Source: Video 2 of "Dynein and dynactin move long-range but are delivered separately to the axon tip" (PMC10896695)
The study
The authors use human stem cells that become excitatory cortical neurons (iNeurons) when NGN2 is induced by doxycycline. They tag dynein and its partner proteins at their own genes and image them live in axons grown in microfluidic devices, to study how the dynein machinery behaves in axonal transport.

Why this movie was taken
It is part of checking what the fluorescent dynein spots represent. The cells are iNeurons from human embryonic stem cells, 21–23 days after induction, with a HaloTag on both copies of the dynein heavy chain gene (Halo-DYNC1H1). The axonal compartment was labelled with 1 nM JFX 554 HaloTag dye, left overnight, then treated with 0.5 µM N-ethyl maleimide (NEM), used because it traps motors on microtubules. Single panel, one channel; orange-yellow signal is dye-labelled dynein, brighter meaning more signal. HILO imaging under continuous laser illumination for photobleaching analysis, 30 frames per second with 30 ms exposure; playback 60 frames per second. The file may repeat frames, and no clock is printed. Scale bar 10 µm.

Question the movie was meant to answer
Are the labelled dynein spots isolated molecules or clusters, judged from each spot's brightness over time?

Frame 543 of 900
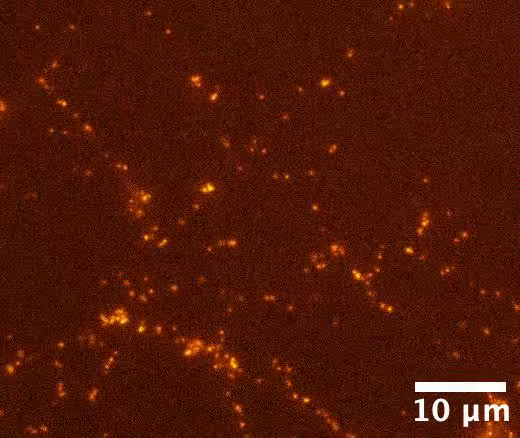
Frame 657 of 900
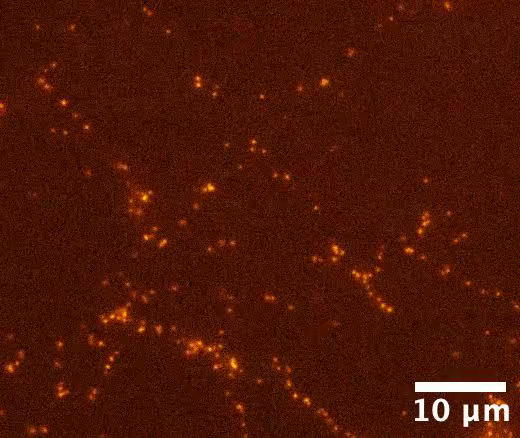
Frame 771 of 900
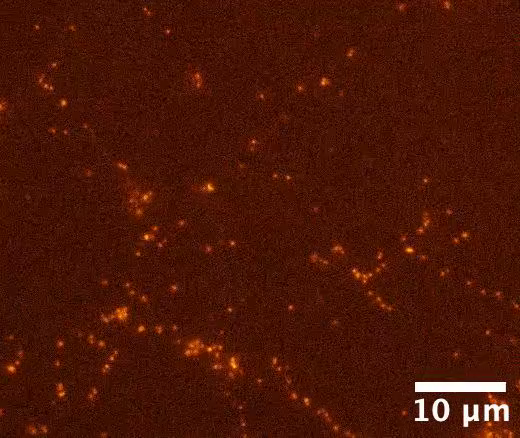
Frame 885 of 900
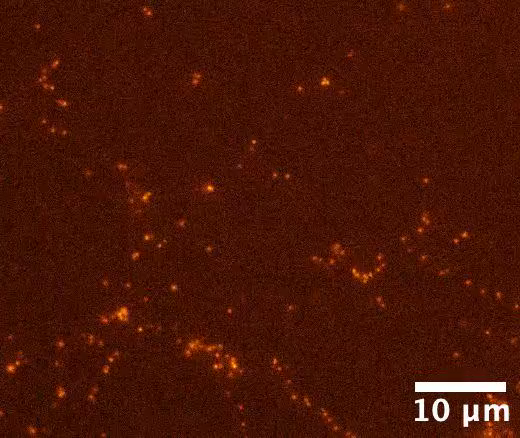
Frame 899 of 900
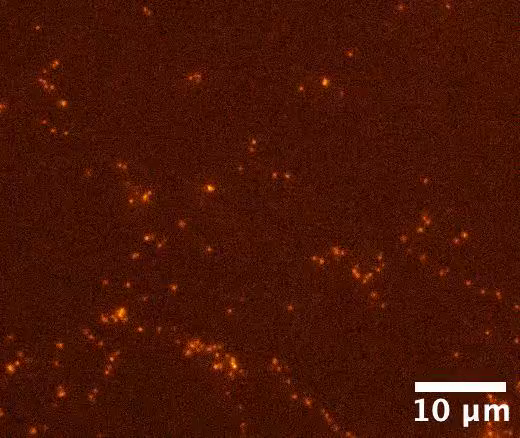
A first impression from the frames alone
A dynein punctum shuttles about 2.5 µm out and back twice despite NEM. Seen: a faint punctum leaves the junction group, travels about 2.5 µm, returns and repeats the trip, with legs of about 0.5–1.5 s both ways, while neighbouring puncta stay fixed. Known: dynein on cargo usually walks at about 1 µm/s toward one microtubule end. Inference: if the legs were one-dimensional diffusion, squared displacement over twice the time gives about 2–6 µm²/s. That suits a complex free in the cytoplasm better than one sliding while microtubule-bound. The repeated return suggests a trap or barrier at each end, or a tethered membrane carrier. It could be an untrapped dynein pool that visits favoured sites.

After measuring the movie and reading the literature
One dynein spot still wanders despite motor-trapping drug
In nerve-cell axons treated with a chemical meant to lock motors onto their tracks, most dynein spots stay fixed, but one dim spot was seen to leave a swelling and travel about 2.5 µm out and back twice, probably a leftover drifting motor of the kind the authors already describe in untreated axons, though this cause was not tested.

The tests that would settle the cause (microtubule and membrane markers, NEM dose, more NEM fields, every raw frame) cannot be run here. What follows is one event in one NEM movie.

NEM was used to freeze motors on microtubules so that bleaching steps of each dynein spot could be counted. The first reader noticed one spot that did not freeze, and that observation is right. From frame 777 a dim punctum leaves a bouton, travels 2.4-2.6 µm along a thin branch, comes back, and repeats the trip; a shorter excursion follows before it merges with the bouton near frame 879. It stands 5-11 times above noise in every kept frame, while 79 fixed spots share only 2-3 nm of jitter. From about frame 853 another spot occupies the neck, so identity beyond that point is uncertain.

The interpretation is partly right. The spot is about as bright as the last bleaching step of fixed spots and moves both ways, so one-way dynein walking does not fit. Apparent diffusion is 0.9-1.5 µm²/s; bounded simulations favour about 1.5-2, so most of the reader's 2-6 range is too high. A trap at each end is not supported: the near end is a bouton, the far turns have no dwell, and the mid-branch pause is ordinary once its position is picked from the data.

Other spots wander too. How many depends on the criteria: between 1 of 653 and 73 of 864 linked tracks, so mobile spots are a minority but I give no single fraction. Three tracked by hand were slower, D 0.20-0.42. In untreated axons the paper states that most such spots diffuse freely; its Fig. S1 C shows similar zigzags, and 4 of 5 windows in Video 1 gave D 1.3-2.3. The simplest reading, inferred, is that a little of that known diffusing pool escapes NEM. The passages read do not mention a remainder.

One feature fits poorly. Steps are more persistent than a bounded random walk: autocorrelation 0.39 overall, 0.35 in the unambiguous frames, where P is 0.003-0.013, or about 0.02-0.11 after allowing for nine tracks. It was a post hoc test, and values of 0.37 appear in fragments elsewhere. Brief directed bouts on a small membrane carrier, described at lower speed for synaptic vesicles, remain possible.

The event is real, modest and probably explained. Its use is a reminder that in this field 0.5 µM NEM left some dynein mobile.

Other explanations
(a) Dynein on a small membrane carrier with brief directed runs (residual motor, actin or tether): about 22%. For: near-linear legs at 3.8-3.9 µm/s both ways; autocorrelation +0.39 against -0.10 to +0.13 in the 8 other mobile tracks of the first linker run. Against: the contrast is not robust, since other linker settings gave +0.37 for fragments at two other places, and 2 of 5 untreated windows gave 0.60-0.66 (smoothed tracks); faster than the paper's 1.76 µm/s average; one event, no membrane marker.

(b) Sliding diffusion while microtubule-bound: about 6%. For: stays on a line. Against: D about 1-2 µm²/s is too fast by general knowledge; not tested.

(c) Different spots blinking in turn, or drift: about 2%. Against: continuous line, 2-3 nm common jitter. Identity exchange at the neck after 853 remains possible.

(d) Trap or barrier at each end: not supported. The near end is a bouton mouth; the far turns at 4.67 and 4.86 µm show no dwell. Occupancy near 3.5 µm is unusual if that position is fixed beforehand (P=0.001-0.016) but ordinary once chosen from the data (P=0.35-0.50); an earlier static spot lies about 0.3 µm away, at 3.74-3.87.

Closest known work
Nearest: PMC10896695 (opened, source). Same tag and 1 nM labelling; describes freely diffusing dynein without NEM. Left as new: only that some dynein remains mobile with 0.5 µM NEM, with one track and its D measured.

PMC10798859 (opened passages): HILO of single dynein in HeLa; dynein stays about 0.59 s on microtubules and otherwise diffuses in the cytoplasm, but imaging was set to hide diffusing molecules. Non-neuronal.

PMC3786890 (opened passages): kinesin-1 diffuses one-dimensionally in CAD neurites, D 4.08 µm²/s by FRAP. Different motor, ensemble method.

PMC7578807 (opened passages): synaptic vesicles leave clusters with about 1 µm active bouts linked by free diffusion, median 0.96 µm/s. Precedent for rival (a); slower, different label.

PMC4893161 (opened passages): dynein-GFP in growth cones recovers slowly after bleaching, read there as no free diffusion; goes against a large free pool. Ensemble, no NEM.

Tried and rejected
The first windowed tracker locked onto the bright bouton for frames 777-807 and was discarded. Drift, blinking, frame blending and repeated frames were tested and rejected; only every second frame is available, but Video 1, kept frame by frame, shows no consecutive duplicates. If the file subsamples the stated 2 min, all speeds and D would fall. Favoured-site trapping failed simulation. My earlier single figure for the mobile fraction was dropped: it depends on linker settings, from 1 of 653 to 73 of 864 tracks. My earlier claim that no other track shows such persistence was also dropped. Video 1 step statistics are only rough because of compression and path smoothing. Searches for NEM or single-molecule dynein in axons gave no closer match.

